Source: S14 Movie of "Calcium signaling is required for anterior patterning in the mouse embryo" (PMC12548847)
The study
The authors film a genetically encoded calcium reporter in live mouse embryos from E0.5 to E5.5 to describe calcium activity in each tissue, and test its role with inhibitors. At E5.5 the embryo is an egg cylinder: the epiblast abuts the proximally located extraembryonic ectoderm, and a single-layered epithelium, the visceral endoderm, surrounds both.

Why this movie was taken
It extends single-section confocal imaging to a near-full volume. One freshly dissected, untreated GCaMP6f:mTmG embryo is shown as maximum intensity projections from a lattice light-sheet microscope. Left panel: membrane-tdTomato (grey, cell outlines) merged with GCaMP6f (labelled in magenta, brighter when cytosolic calcium rises; shown in blue, purple and red tones, with no colour key given). Right panel: GCaMP6f alone. The 18 frames are a subset of a 20 min recording; the printed clock runs from 0 to 85 s, about 5 s per frame (the caption says 20 s, a figure legend 5 s). Scale bar 25 µm.

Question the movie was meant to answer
Where and when does calcium change in the embryo's tissues, and how are changes in different cells related in space and time?

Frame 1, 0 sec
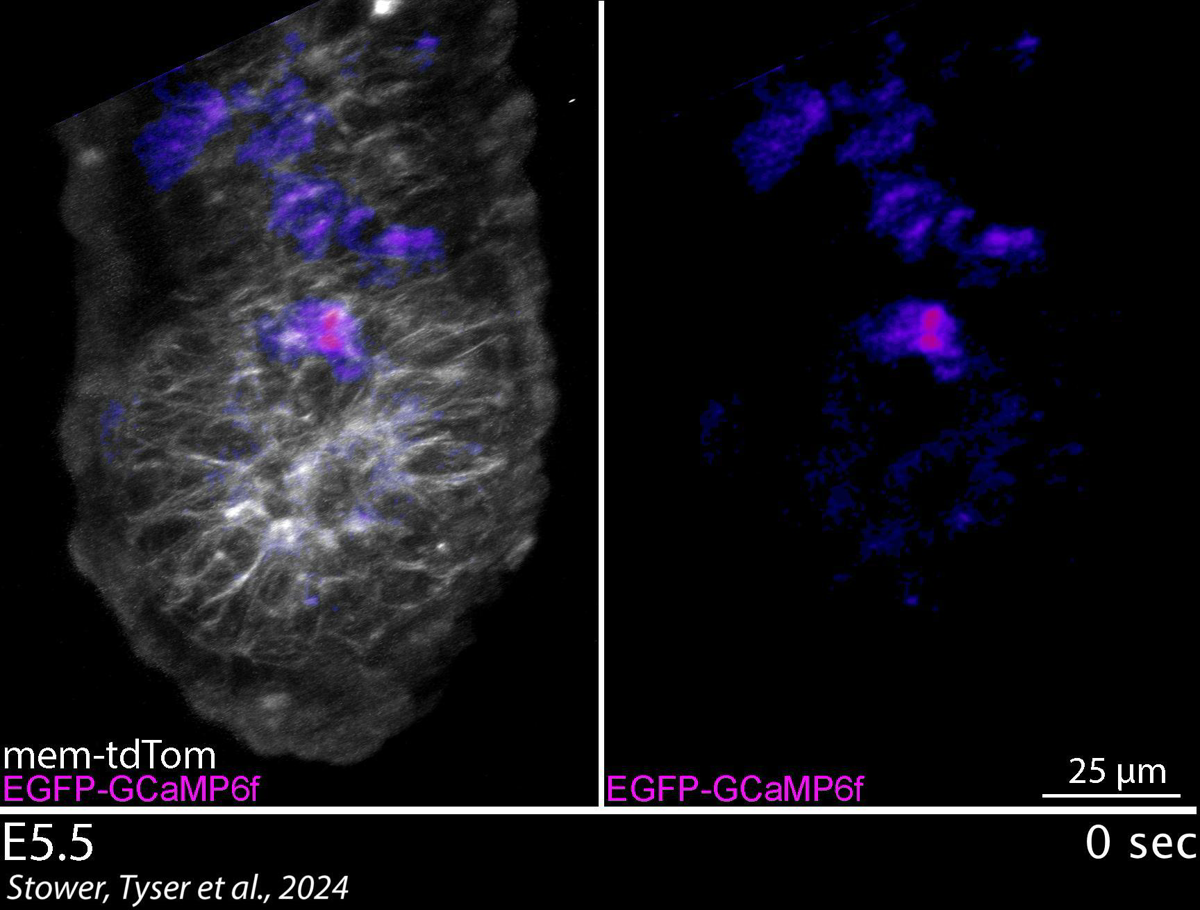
The E5.5 mouse embryo is an egg cylinder of three tissues. Its distal epiblast will form the body, the proximal extraembryonic ectoderm contributes to the placenta, and the visceral endoderm wraps both in a thin epithelium. Membrane-tdTomato shows the epiblast cells as elongated wedges whose membranes converge on a bright centre, as expected of a polarised epithelium with its apical ends facing inward.

In many cells, cytosolic calcium is kept low by pumps and rises when it is released from the endoplasmic reticulum or enters across the plasma membrane. GCaMP6f brightens as it binds this calcium, and the recording asks which cells signal, and whether neighbours do so together or in sequence.

At the start, calcium reporting is uneven. Several separate, cell-sized or larger patches are raised in the proximal, extraembryonic half, and the strongest lies near the epiblast–extraembryonic ectoderm boundary. Most of the epiblast gives only a weak, speckled signal, and the outer visceral endoderm is nearly silent apart from a faint lateral patch. The proximal patches probably belong to extraembryonic ectoderm, but the projection collapses depth, so overlying visceral endoderm could contribute. One frame cannot separate brief transients from steadily high calcium or stronger reporter expression; their rise and fall will.

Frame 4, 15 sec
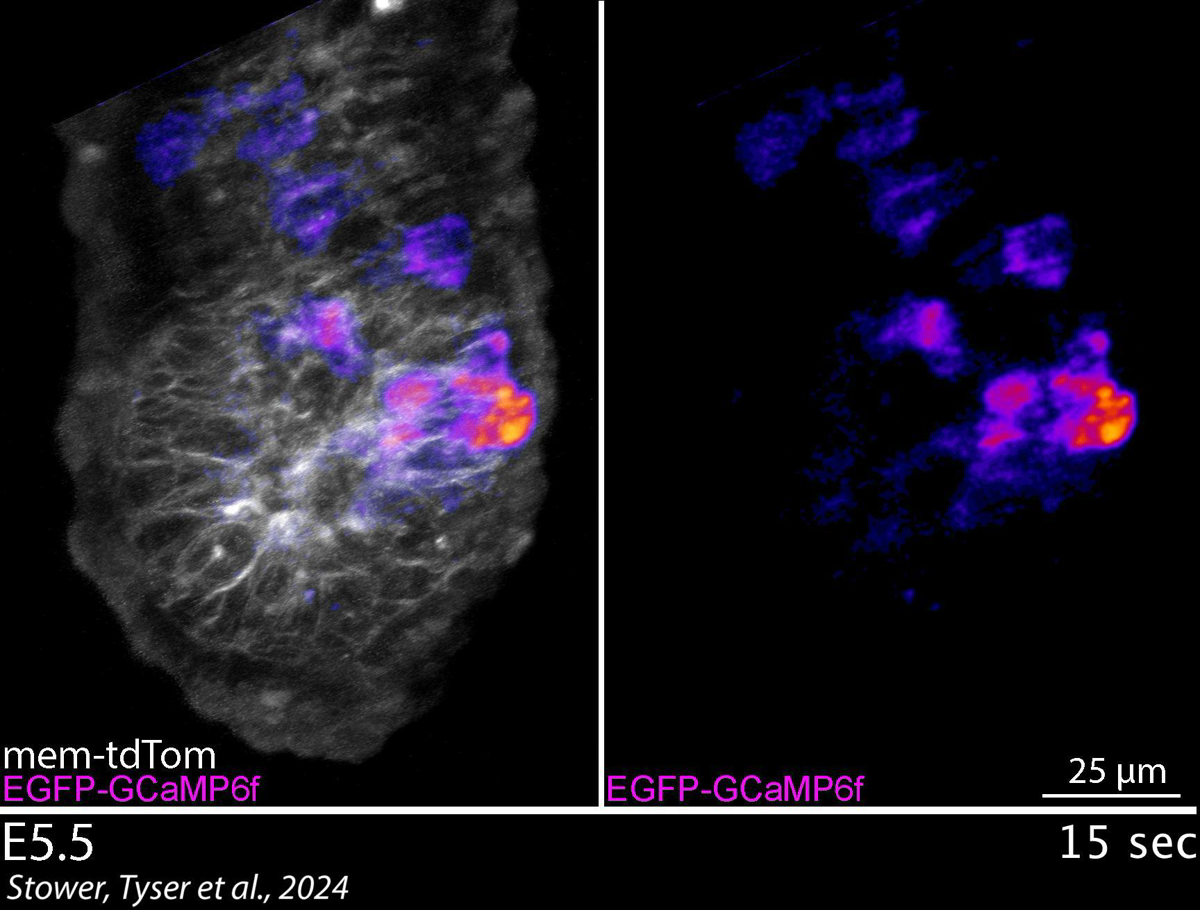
A new calcium wave has started at the lateral edge of the embryo, just distal to the epiblast–extraembryonic ectoderm boundary, and has entered the epiblast from its basal side. GCaMP6f rises by 5 s in one spot about 10 µm long, lying along the surface and outside the line where the radial epiblast membranes end. The first cell is therefore most likely visceral endoderm, although a bulging basal end of an epiblast cell is not excluded. The front gains about 5 µm inward by 10 s and another 17 µm by 15 s, when patches light near the apical ends of the wedge cells. That distance is roughly one epiblast cell's length, and the membranes run along it, so calcium may be travelling from base to apex inside cells. The territory is also about 13 µm wide, so several wedges side by side are probably involved.

Released ATP could carry the signal across the laminin-rich basement membrane between the two tissues (PMC13046470); within the epiblast, gap junctions could pass IP3 or calcium. The front's 1–3 µm per second does not decide: in the mouse cochlea, gap-junction waves run at 1–3 and damage-triggered, partly ATP-dependent ones at about 7 (PMC6312409).

Proximally, one patch resolves into a compact, brighter, cell-sized area, while the outermost patch loses more than half its signal at its inner end, both separately from the wave. The faint lateral patch on the opposite flank is gone by 10 s.

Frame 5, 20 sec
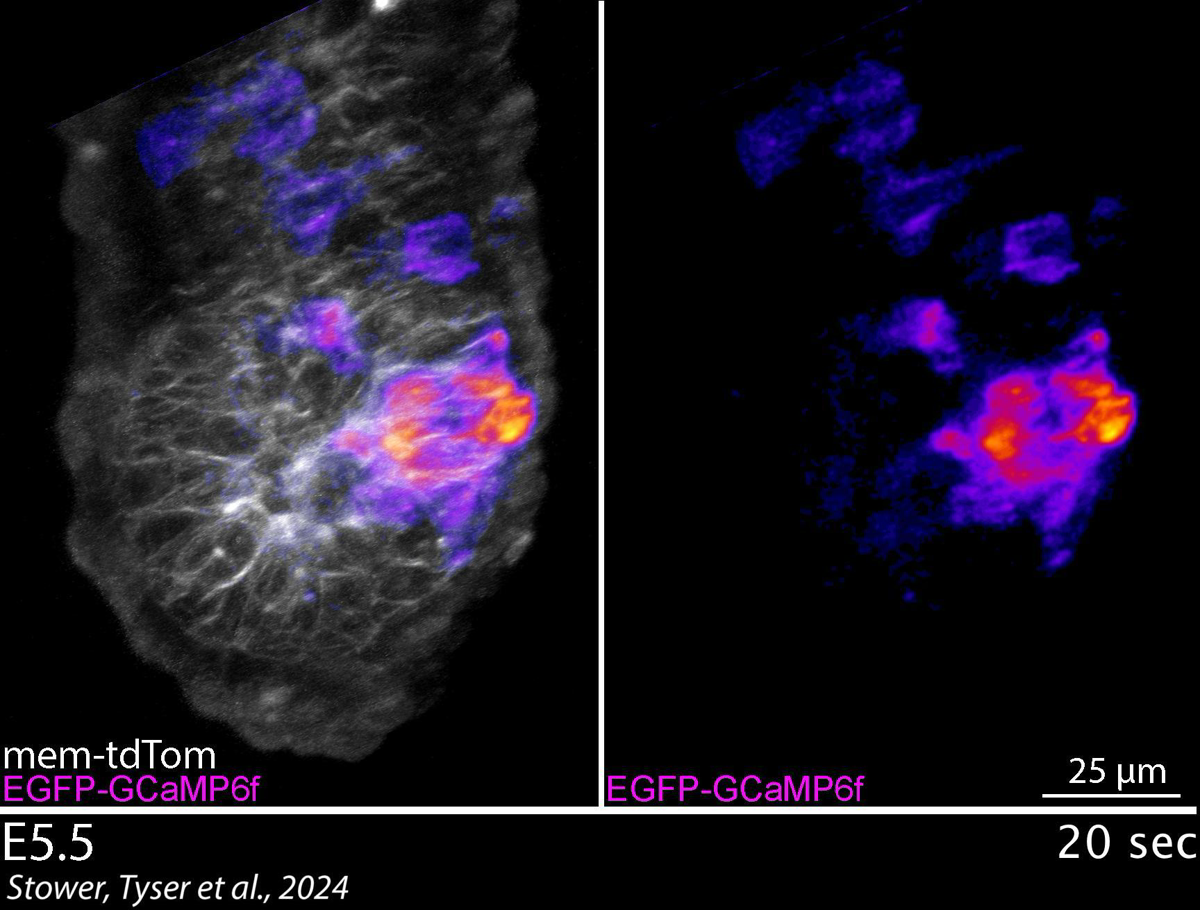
The wave is still recruiting epiblast territory, and its source has not yet shut off. The inner patches among the wedge-shaped cells brighten and merge with the lateral focus, nearly doubling the strongly raised area. One narrow extension gains about 8 µm toward the bright apical centre, as if calcium is rising along a wedge cell's basal–apical axis, and the territory advances about 10 µm distally with a fainter tip beyond, both near 2 µm per second. The first spot reaches its plateau about 15 s after it appeared, so each transient outlasts its passage to the next cell and many cells are high together. Sustained store release or slow clearance could explain this.

The spread is uneven: its proximal tip has hardly advanced, and the nearby boundary patch barely responds. Gap-junction coupling or excitability may therefore be weaker toward the extraembryonic ectoderm, though the projection could mislead about which cells touch.

Farther proximally, the compact cell now has a dim centre, possibly its nucleus. A faint spot and a thin streak also appear, too weak to call events yet.

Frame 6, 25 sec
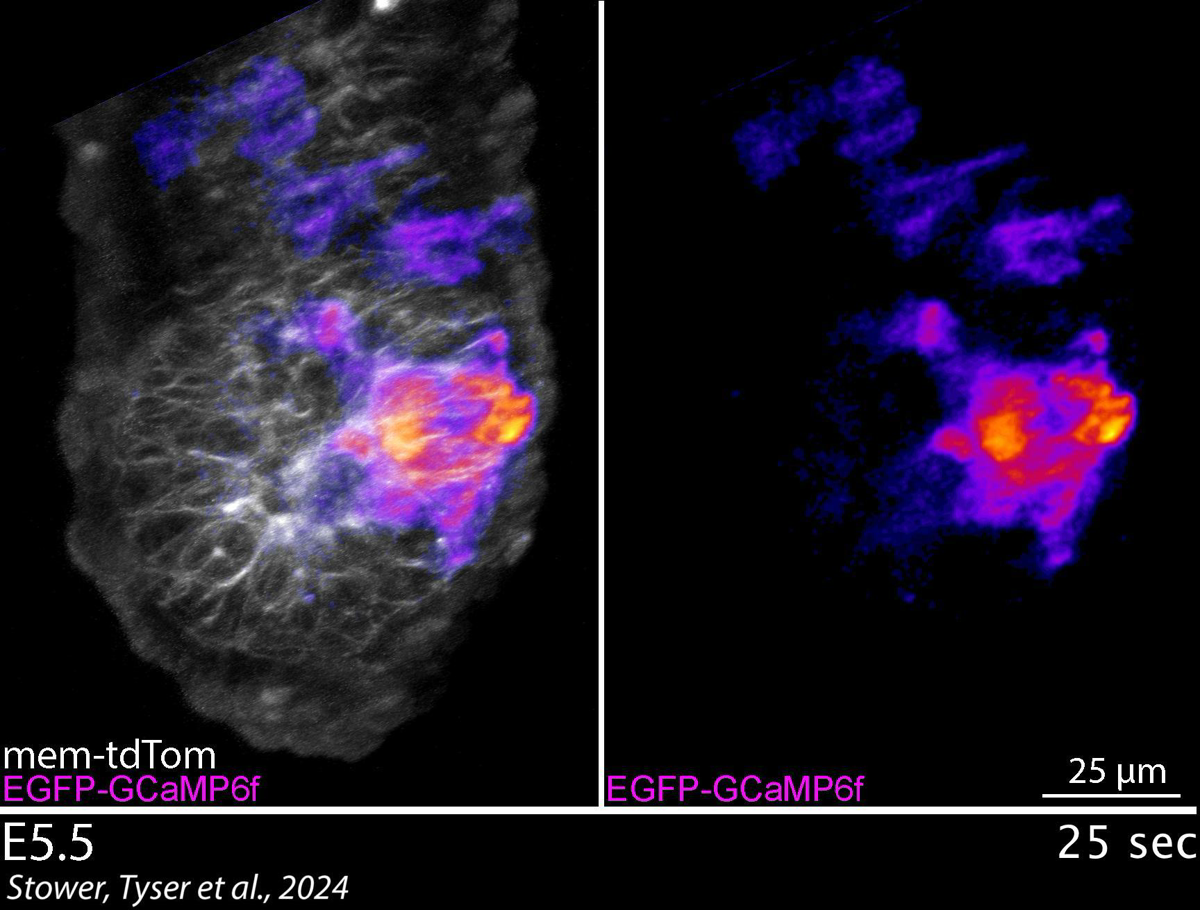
The wave has nearly stopped gaining ground, but calcium is still climbing in the cells it has already recruited. The tips pointing toward the apical centre and the distal pole have barely moved since 20 s. Behind them, the inner focus intensifies and widens, and the territory between it and the distal tip fills in. Each cell therefore probably takes several seconds to peak, as store release amplifies a small initial trigger. The first lateral focus remains high after about 20 s.

A faint rise now fills the gap toward the boundary patch, which does not itself brighten. This weakens my earlier suggestion of a proximal barrier: spread there may be slow rather than blocked, although scattered light could contribute.

The faint proximal spot and streak have strengthened, so they now look like real activity. The spot joins the compact cell in a band reaching the lateral edge, by spread within one elongated cell or into a neighbour. A dark gap still separates them from the wave, suggesting a local, independent signal.

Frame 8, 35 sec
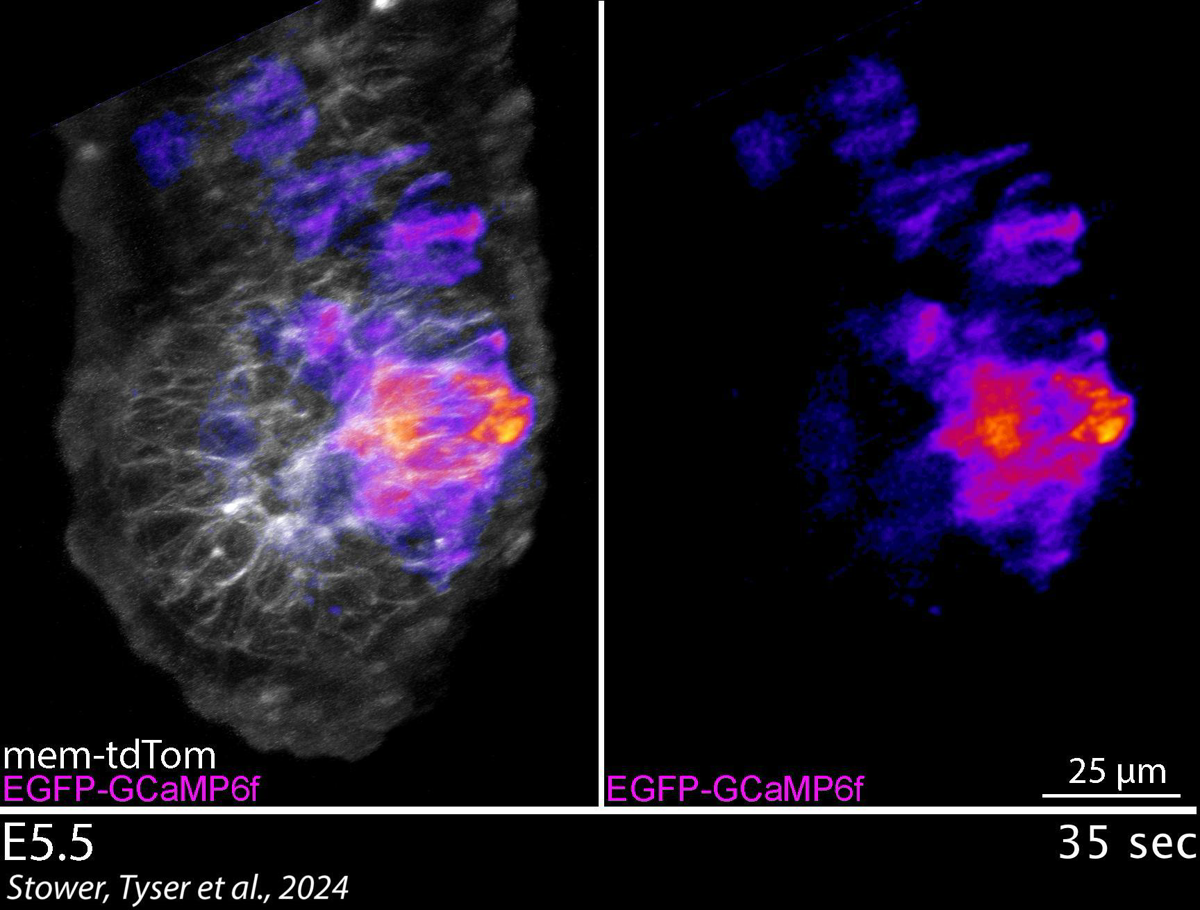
The wave is passing from build-up to early recovery, reaching its greatest extent at about 30 s. The inner focus stays high to 30 s, and its hottest part has shrunk by 35 s, whereas the lateral focus, the first to rise, has only just begun to dim. Recovery therefore does not simply follow the order of recruitment; cells probably differ in how long they release calcium or how fast pumps clear it.

The apical front has not moved, and the distal tip, after brightening to 30 s, is already dimming. Late gains come instead from filling-in near the apical ends and from a slow proximal creep: a weak, separate spot now bridges toward the boundary patch, peaking about 10 s after the inner focus, which further supports slow proximal spread. Across the apical centre, a faint, rounded, cell-sized patch emerges without a visible bright path, perhaps a deeper cell responding independently.

Proximally, the lateral-edge spot fades within about 10 s as the compact cell brightens, most strongly at its edge-facing end, which peaks at 30 s. This favours hand-over between neighbours, though calcium moving within one elongated cell remains possible.

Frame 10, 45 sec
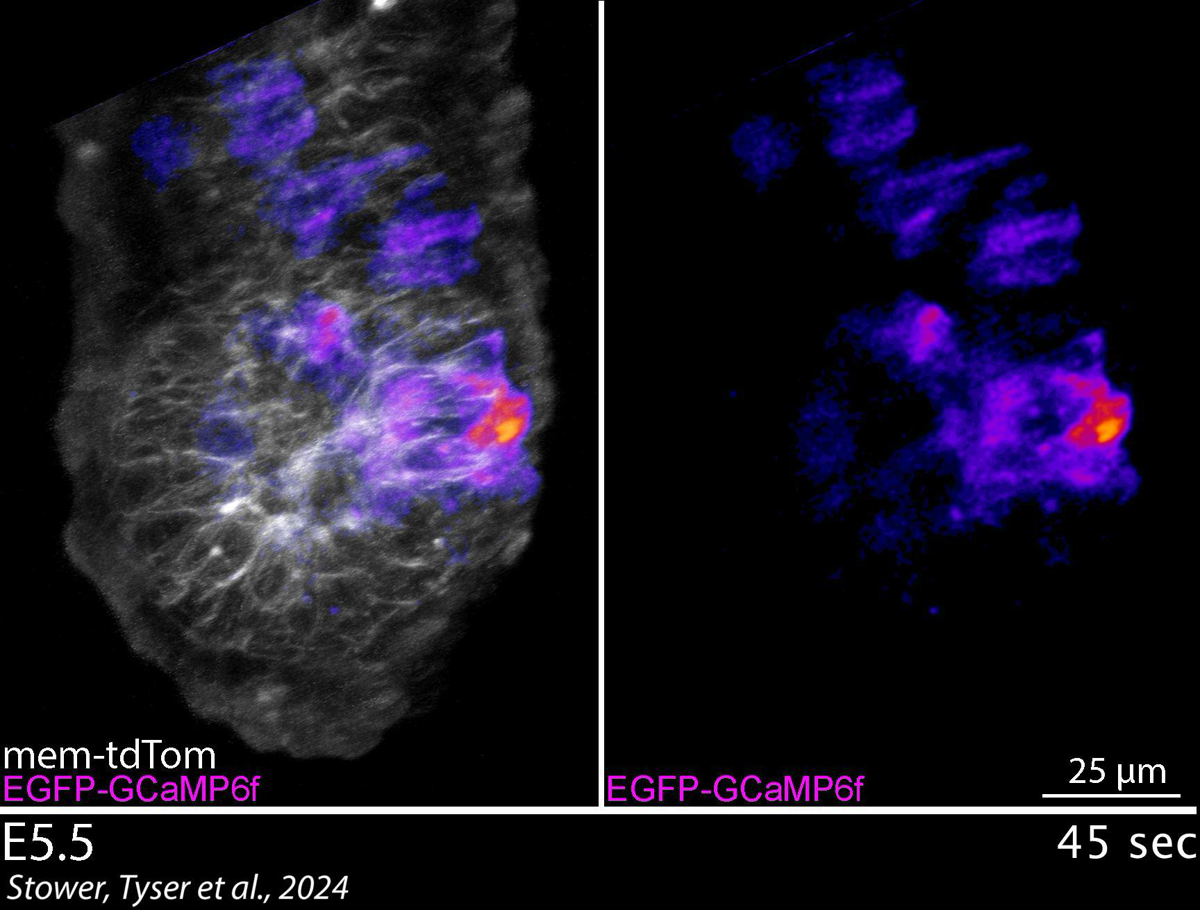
The epiblast cells recruited by the wave are now clearing calcium, while the source stays active. Within 10 s the inner focus falls from near-peak to intermediate signal and the distal tip almost disappears, yet the lateral focus, though smaller, is still intense about 40 s after it appeared. Late-recruited cells are therefore recovering before the initiating site. Pumps returning calcium to the endoplasmic reticulum or out of the cell probably drive this fall; a sustained stimulus, continuing store release or calcium entry could keep the source high.

A dim oval stands out between the two foci as its surroundings fade. The same place was already a trough at 15–20 s, so it is more likely a nucleus than a cell that recovered sooner. Just distal to the source, a patch only about 3 µm inside the embryo's outer edge brightens, probably a late-recruited visceral endoderm cell, even as the wave collapses.

The faint bridge to the boundary patch fades. Because it had peaked about 10 s after the core, scattered light alone is an unlikely explanation; this looks like a brief, late step of proximal spread. The boundary patch itself barely changes, and the compact proximal cell loses its edge-facing peak, so both behave independently of the wave.

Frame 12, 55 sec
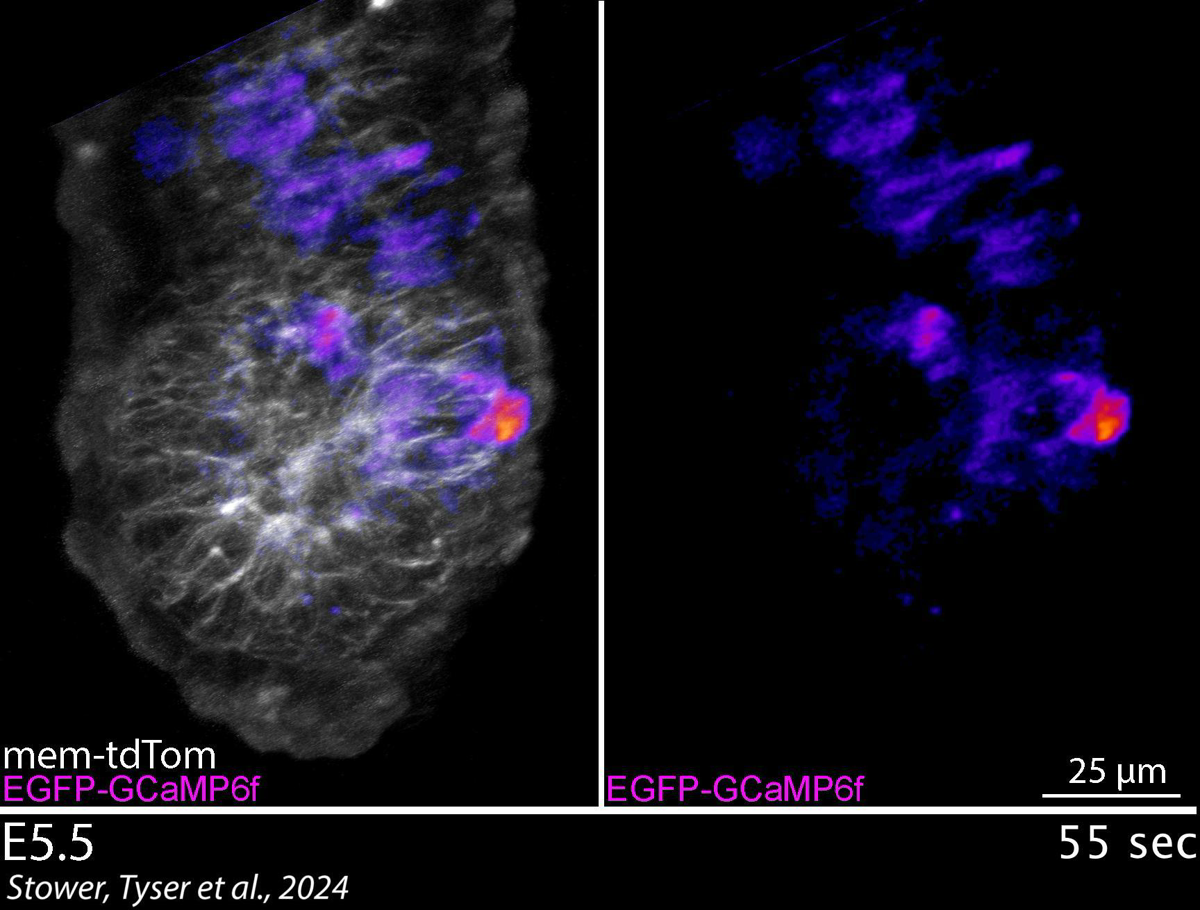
The recruited epiblast has nearly finished recovering, while the wave's source remains active. Across the wedge-shaped cells, GCaMP6f falls from intermediate to faint, but the lateral focus, now about 10 µm across, stays intense about 50 s after it appeared. It therefore probably lies within one cell, or part of one, held high by continued store release or calcium entry. Its neighbours do not re-ignite, perhaps because their release channels are refractory, their stores are partly depleted, or the relay signal has faded.

The dim oval keeps its place within a brighter rim as calcium falls, favouring a nucleus that excludes the reporter over a cell that recovered early. The late rise just distal to the source is almost gone, so that recruitment was brief. The rounded patch across the apical centre also fades, giving a transient of roughly 20 s.

Proximally, the compact cell loses more signal at its lateral end, while the elongated patch beyond it brightens at its lateral tip by 55 s. These opposite changes again suggest local control separate from the wave.

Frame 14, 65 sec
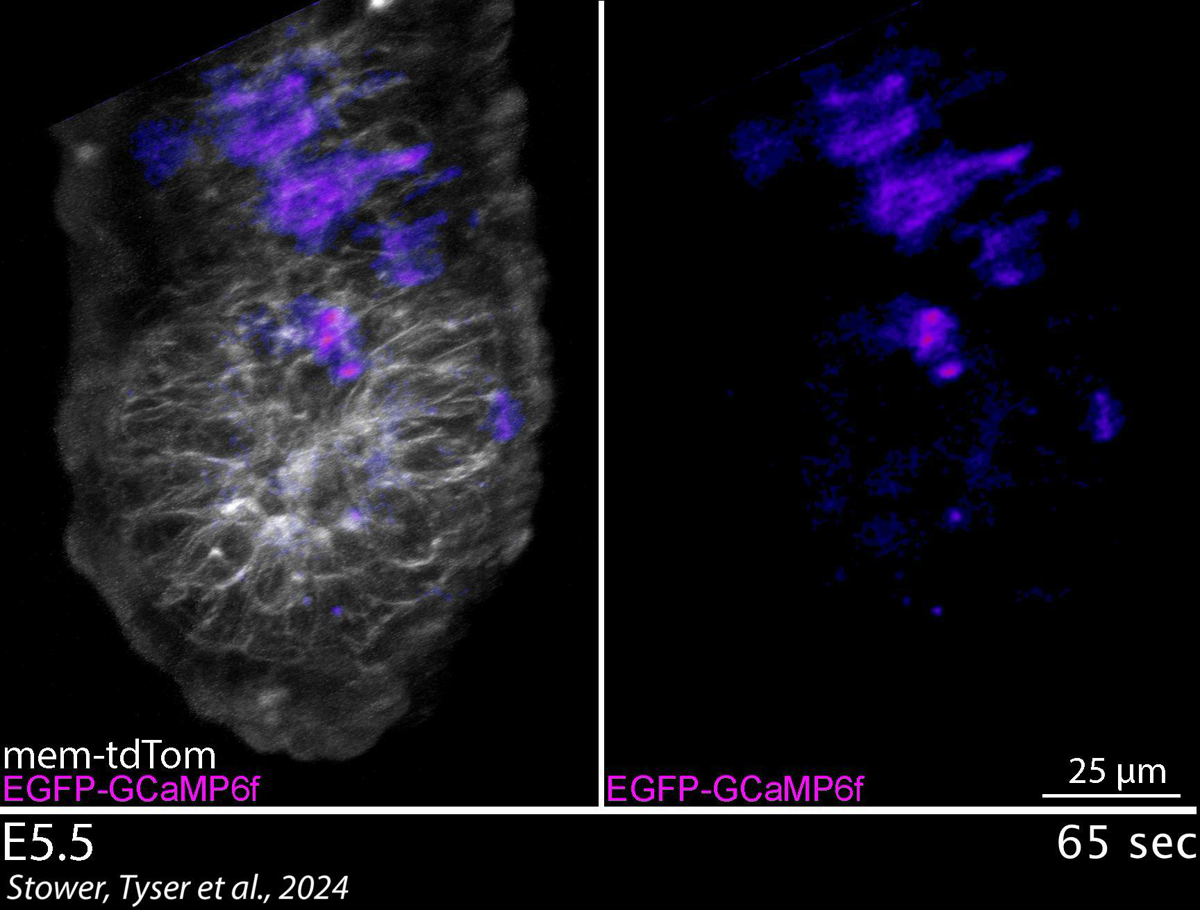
The wave's source has now shut down, ending a signal that lasted about a minute there. Its GCaMP6f declines only slowly until 55 s, then roughly halves in each 5 s, and by 65 s is only a dim crescent just inside the embryo's outer edge. This late fall is about as fast as that of the quickest-recovering epiblast cells, so the source differs in how long calcium was held up, not in how fast it can be cleared. That favours prolonged release or entry and argues against my earlier idea of slow clearance. The epiblast's last residual signal disappears in the same 10 s, so it may have depended on the source, although coincidence is possible. The crescent still fits visceral endoderm best, without excluding an epiblast cell's basal end.

Proximally, calcium in the elongated patch rises through its inner body after its lateral tip brightened, suggesting inward spread within one cell or into a neighbour. The boundary patch's main body dims slightly, but a spot a few micrometres wide brightens at its distal end at 65 s, perhaps a local release or a separate cell. With the wave spent, these look like independent signals.

